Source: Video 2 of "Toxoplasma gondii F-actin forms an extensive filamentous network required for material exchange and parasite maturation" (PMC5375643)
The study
The authors examine what parasite actin does while Toxoplasma gondii grows inside human foreskin fibroblasts. The parasites multiply within a membrane-bound compartment, the parasitophorous vacuole. The authors use a conditional actin knockout, a fluorescent actin probe and live imaging.

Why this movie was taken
It is the control for a photobleaching (FRAP) experiment that is also done on parasites lacking actin. The parasites here are the RH strain with normal actin. They constitutively express a fluorescent protein (called YFP in the movie title and GFP in the caption), shown in grey; brightness reports the amount of unbleached protein. No actin probe is described for this movie. An individual parasite is bleached with a 405 nm laser, and the vacuole is filmed by widefield fluorescence microscopy. Single panel. The printed clock runs from 00:00 to 02:44, probably minutes:seconds, although its units are not printed; the file has 21 frames. The caption gives 5 fps, while the methods give one image per second. Scale bar 5 µm.

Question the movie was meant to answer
What happens over time to the fluorescence of a bleached parasite and of the other parasites in the same vacuole?

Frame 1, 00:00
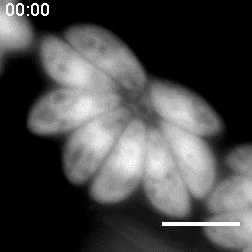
Eight Toxoplasma tachyzoites lie in a rosette, consistent with three synchronous rounds of division from one founder inside a parasitophorous vacuole in a fibroblast. Each round is known to occur by endodyogeny, in which two daughters form inside a mother. Rosette parasites normally face their apical, invasive ends outward, while their basal ends converge on a residual body, a small remnant of maternal cytoplasm. Here the tapered inner ends meet around a dim but not black centre, which fits a residual body holding a little fluorescent protein, although out-of-focus light in widefield could contribute.

The reporter fills each cytoplasm. The brighter patch toward the basal half is probably the nucleus, which free fluorescent protein can enter, and the darker apical spots are probably organelles that exclude it. Dark seams show that the parasites' flanks are separate, so any cytoplasmic continuity would most likely run through the basal ends.

Bleaching one parasite tests this. If the cytoplasms are connected, unbleached protein should flow in while the donors dim; if they are sealed, the target should stay dark apart from slow new synthesis. At present all eight are bright, with only modest differences, so no parasite shows a bleached state yet. Parts of neighbouring vacuoles offer unconnected references.

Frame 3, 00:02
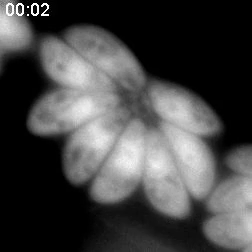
The vacuole did not visibly change. All eight tachyzoites keep their reporter, and none shows the abrupt loss that bleaching would cause, so these moments serve as the baseline before bleaching. The parasites also hold their places around the residual body, as expected for intracellular tachyzoites that are not attempting to leave the host cell.

This steadiness fits either sealed or connected cytoplasms. If the basal ends are joined, reporter could be moving between parasites continually, but with concentrations already balanced there would be no net flow to see. The persistently dimmer parasite at one end of the rosette does not argue against a shared pool, because in widefield its brightness also depends on its thickness and focus. Only bleaching, by creating a steep difference in unbleached protein, can reveal exchange. All eight parasites and their neighbours outside the rosette dim together by about 2% in two seconds. A loss shared by unconnected vacuoles is probably a small effect of the imaging light on the fluorophore, and it shows how slight a change must be before it stops being informative.

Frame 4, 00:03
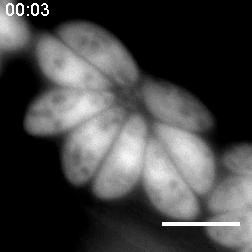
One tachyzoite has lost about 30% of its reporter fluorescence in one step: the one flanking the rosette's gap, opposite the parasite that was already dimmest. The drop spans the cell from apical to basal end, while its adjoining neighbour changes by only 2-4%, so it was most likely the laser target. Its intact outline argues against lysis, and the loss fits destruction of the fluorophore rather than escape of protein.

Dimming along the whole cell is expected, because free fluorescent protein normally diffuses across a cell this small within about a second, carrying bleached and unbleached molecules together. The remaining signal could be incompletely bleached protein, early inflow from siblings or out-of-focus light; one frame cannot separate these.

The target should now be a sink if the basal ends are connected. The other parasites show no clear matching loss yet. The rosette also rearranges in the same step. The target and the sibling across the gap shift together by about 0.5-0.6 µm, and the two siblings beside the target swivel by roughly 10°, while parasites outside move less than 0.2 µm. The parasites therefore moved within their own vacuole, perhaps in response to the laser, and their changed tilt and focus make small brightness differences unreliable.

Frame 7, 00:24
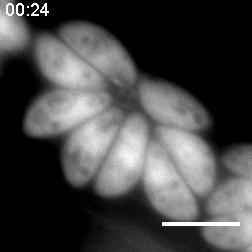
The bleached tachyzoite is regaining fluorescence, which suggests that unbleached reporter is entering from its siblings. The rise is fastest at the start: about a quarter to two-fifths of the lost signal returns by 00:04, within a second of the bleached frame, and a little over half by 00:24 (if the clock reads minutes:seconds). It still remains dimmer than most of the rosette. Making and maturing new fluorescent protein normally takes many minutes, and in other wild-type Toxoplasma vacuoles bleached as a whole nothing returned within 3 minutes [PMC5477499], so synthesis is an unlikely source. Reversible recovery of the fluorophore, which can act within seconds for GFP [PMC4169462], could contribute most to the first jump, as could a focus shift, since the target's apical organelles also became clearer.

The target brightens along its whole length with no visible front from the basal end. That fits entry through a narrow connection, probably at the residual body, followed by rapid mixing inside the cell. The connection itself is not resolved, and the centre stays dim, as a small volume in transit might.

No sibling shows a convincing matching loss. Shared among seven donors, the protein gained so far would cost each only about 2%, so this neither confirms nor excludes transfer.

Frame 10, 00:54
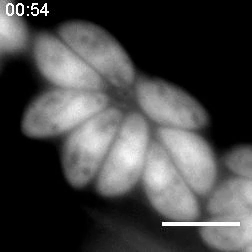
The bleached tachyzoite appears to be moving from rapid refilling toward balance with its siblings. Over these 30 seconds (if the clock reads minutes:seconds) it gains only about 4-5% in brightness, and it has now regained about two-thirds to three-quarters of what it lost. It is over 10% brighter than the dimmest sibling, across the gap, and dimmer than the other six, which is the rank it held before bleaching. Such slowing is expected if reporter diffuses through a shared cytoplasm, because the driving difference shrinks as the target fills. Reversible recovery of the fluorophore could also level off, so the slowing alone does not prove exchange.

The target has brightened in both its basal and apical halves in step, so incoming reporter has probably spread throughout the cytoplasm. Its probable nucleus has brightened too but stands out less than before bleaching; tilt and focus could explain this as well as slower nuclear filling. The siblings still show no loss beyond small focus changes, which also sharpen and blur their organelles. The rosette stays gathered around its dim centre, so the parasites remain positioned for exchange through their basal ends, although no connection is visible.

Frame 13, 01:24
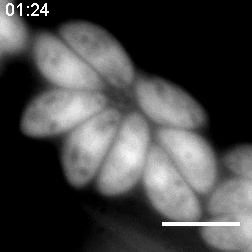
The rosette is close to balance. Over these 30 seconds (if the clock reads minutes:seconds) the bleached tachyzoite gains only about 1%, and its siblings change little beyond frame-to-frame flicker. In a shared cytoplasm, reporter would keep crossing in both directions, but with bleached and unbleached molecules now nearly mixed there would be little net flow. The target lost only about 30% of its own signal, so if eight similar parasites share the loss, the pool should settle only about 4% below its starting level, a cost per donor easily hidden by focus changes. The target is still about 5-10% short of its own starting brightness relative to its siblings, so mixing may be unfinished, or the tilt it took on at bleaching may be dimming it. A reversible recovery of the fluorophore that is nearly complete would also give so slow a phase.

In one sibling, a small dark spot comes in and out of focus within the bright basal patch. It is probably the nucleolus, a dense body that largely excludes free fluorescent protein, which strengthens the earlier reading of that patch as the nucleus.

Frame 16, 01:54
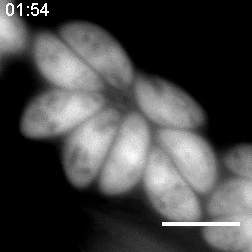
The bleached tachyzoite is still filling, but very slowly: it gains about 1% relative to its siblings over another 30 seconds (if the clock reads minutes:seconds). It stays clearly brighter than the dimmest parasite across the gap and below the other six. In a connected pool, this creeping rise is what the last small difference would drive after most of the reporter has mixed, with thickness and focus setting much of what remains. A sealed cell whose fluorophore was still slowly recovering could also behave this way, so the time course alone does not settle the route.

The parasites keep their arrangement around the dim centre, with no sign of egress or division. In the target, a dark pocket along the outer flank of the basal half has deepened until it reaches the cell's margin, while the dark apical spot has become faint. Because the change is lasting and runs in one direction, it probably reflects an organelle moving or the parasite slowly rolling, rather than a passing focus shift. Dark spots in several siblings also change shape and contrast, and the probable nucleolus fades again; those smaller changes could be focus.

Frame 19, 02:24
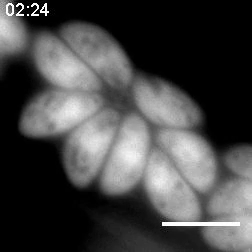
The bleached tachyzoite continues its slow gain, rising by about another 1% while the siblings' mean falls slightly (30 seconds, if the clock reads minutes:seconds). New synthesis remains an unlikely source, because constitutive expression should brighten every parasite together rather than the target alone. The parasite adjoining the target and one on the far side of the rosette have each drifted down by about 1%, while others stay level. This is the direction expected of donors, but it is too small and too uneven to separate from tilt and focus. Neighbouring parasites outside the rosette show no clear dimming, so imaging loss is probably small. Exchange approaching balance remains the likeliest reading, with reversible fluorophore recovery still possible. Matched bleaching of parasites lacking actin would test whether the recovery needs actin.

The parasites keep their basal ends around the dim centre. The dark pocket on the target's outer flank persists, so the organelle or the cell's new tilt is stable, while the probable nucleolus and several apical dark spots in siblings fade or sharpen back and forth, which fits small focus changes.

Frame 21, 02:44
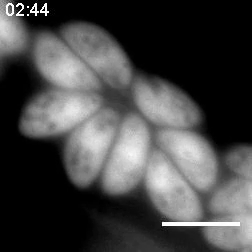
The rosette ends the movie close to balance: over the last 20 seconds (if the clock reads minutes:seconds), the bleached tachyzoite keeps its regained reporter, level to within about 1%. The small dark spot in one sibling's probable nucleus reappears, within the range of earlier focus changes.

The whole sequence is an abrupt loss of about 30% in one parasite, a return that is fastest in the first second and mostly done by about 00:50, then a slow creep to roughly three-quarters to nine-tenths of the lost signal. This best fits a common cytoplasm with exchange through the basal ends, although the connection is not visible. Two siblings end about 3-5% dimmer than just after bleaching and others stay level or brighten, so the donors' cost is not established.

In other work, wild-type recovery takes about a minute and fails without myosin I, and those mutants divide out of step [PMC5477499]. Parasites lacking the actin regulator CAP lose rapid sharing yet still divide largely in synchrony [PMC6785269], so free sharing may help time division without being strictly required. This movie cannot show actin's part. In the companion movie of parasites lacking actin, the bleached cell stays dark for its first six seconds and regains at most about a third of its loss by 90 seconds, partly as focus shifts. Recovery of the fluorophore alone is therefore a poor explanation for the fast rise here.

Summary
Eight tachyzoites, probably the product of three rounds of division, share a vacuole with their basal ends gathered around a dim centre, probably the residual body. Times assume the clock reads minutes:seconds. Until 00:02 all eight hold their reporter apart from a shared loss of about 2%. By 00:03 one has lost about 30% along its whole length, while its intact outline and little-changed neighbour fit selective bleaching. About a quarter to two-fifths of the loss returns by 00:04, a little over half by 00:24 and two-thirds to three-quarters by 00:54. A slow gain of about 3-4% in brightness follows, and the target levels off by 02:44.

The likeliest mechanism is diffusion of unbleached protein from siblings through narrow basal connections, followed by quick mixing inside the target. Other work links such connections to myosin I and synchronous division [PMC5477499], although parasites lacking the actin regulator CAP lose rapid sharing and still divide largely in step [PMC6785269]. Here neither a connection nor actin is visible. Synthesis is too slow to explain the early rise. Reversible recovery of the fluorophore may contribute, but the companion movie of parasites lacking actin shows no rise for six seconds after bleaching, so it poorly explains the fast phase.

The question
The movie answers this partly. The target's course is clear: bright at 00:00, about 30% dimmer at 00:03, rapidly then slowly recovering to 02:44. Estimates of the final recovery run from about three-quarters to nine-tenths of the loss, depending on how the cell is outlined. The target ends, as it began, second dimmest, clearly brighter than the sibling across the gap.

The other seven show no abrupt matching loss. Their mean falls by less than about 1.5% after bleaching, where full sharing would cost each about 3%. The parasite beside the target and one on the far side of the rosette drift down by 3-5%, while others stay level or brighten, so focus and tilt hide any pattern. Parasites outside the rosette give no clear reference loss. The movie supports exchange between siblings but does not prove its source or route; that needs volume measurements of every parasite and a matched comparison without actin.

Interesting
1. The recovery has a fast and a slow part: a jump within about one second, then a rise over tens of seconds. A single narrow connection should give one smooth rate, so the jump could be fluorophore recovery, refocusing, or quick supply from the residual body or a close sibling. Confidence in the jump is good, in its cause low. Bleaching a whole vacuole, or an isolated parasite, with the same laser would separate these.

2. The target refills along its length, without a visible basal front, and its probable nucleus brightens too. The connection, rather than the cytoplasm or nuclear pores, may limit exchange. Confidence is moderate, given the sparse frames. Faster imaging with differently sized fluorescent proteins would estimate the connection's width.

3. The rosette rearranges in two stages. At bleaching the target and the sibling across the gap shift together by about 0.5-0.6 µm and two siblings swivel by roughly 10°; the target then creeps about another 0.5 µm by the end, while parasites outside stay nearly still. The laser may have provoked the first step, and the basal tether may be flexible or the host cell may be pulling on the vacuole. The movement is clear, its cause is not. Mock pulses beside the vacuole and three-dimensional tracking would test this.

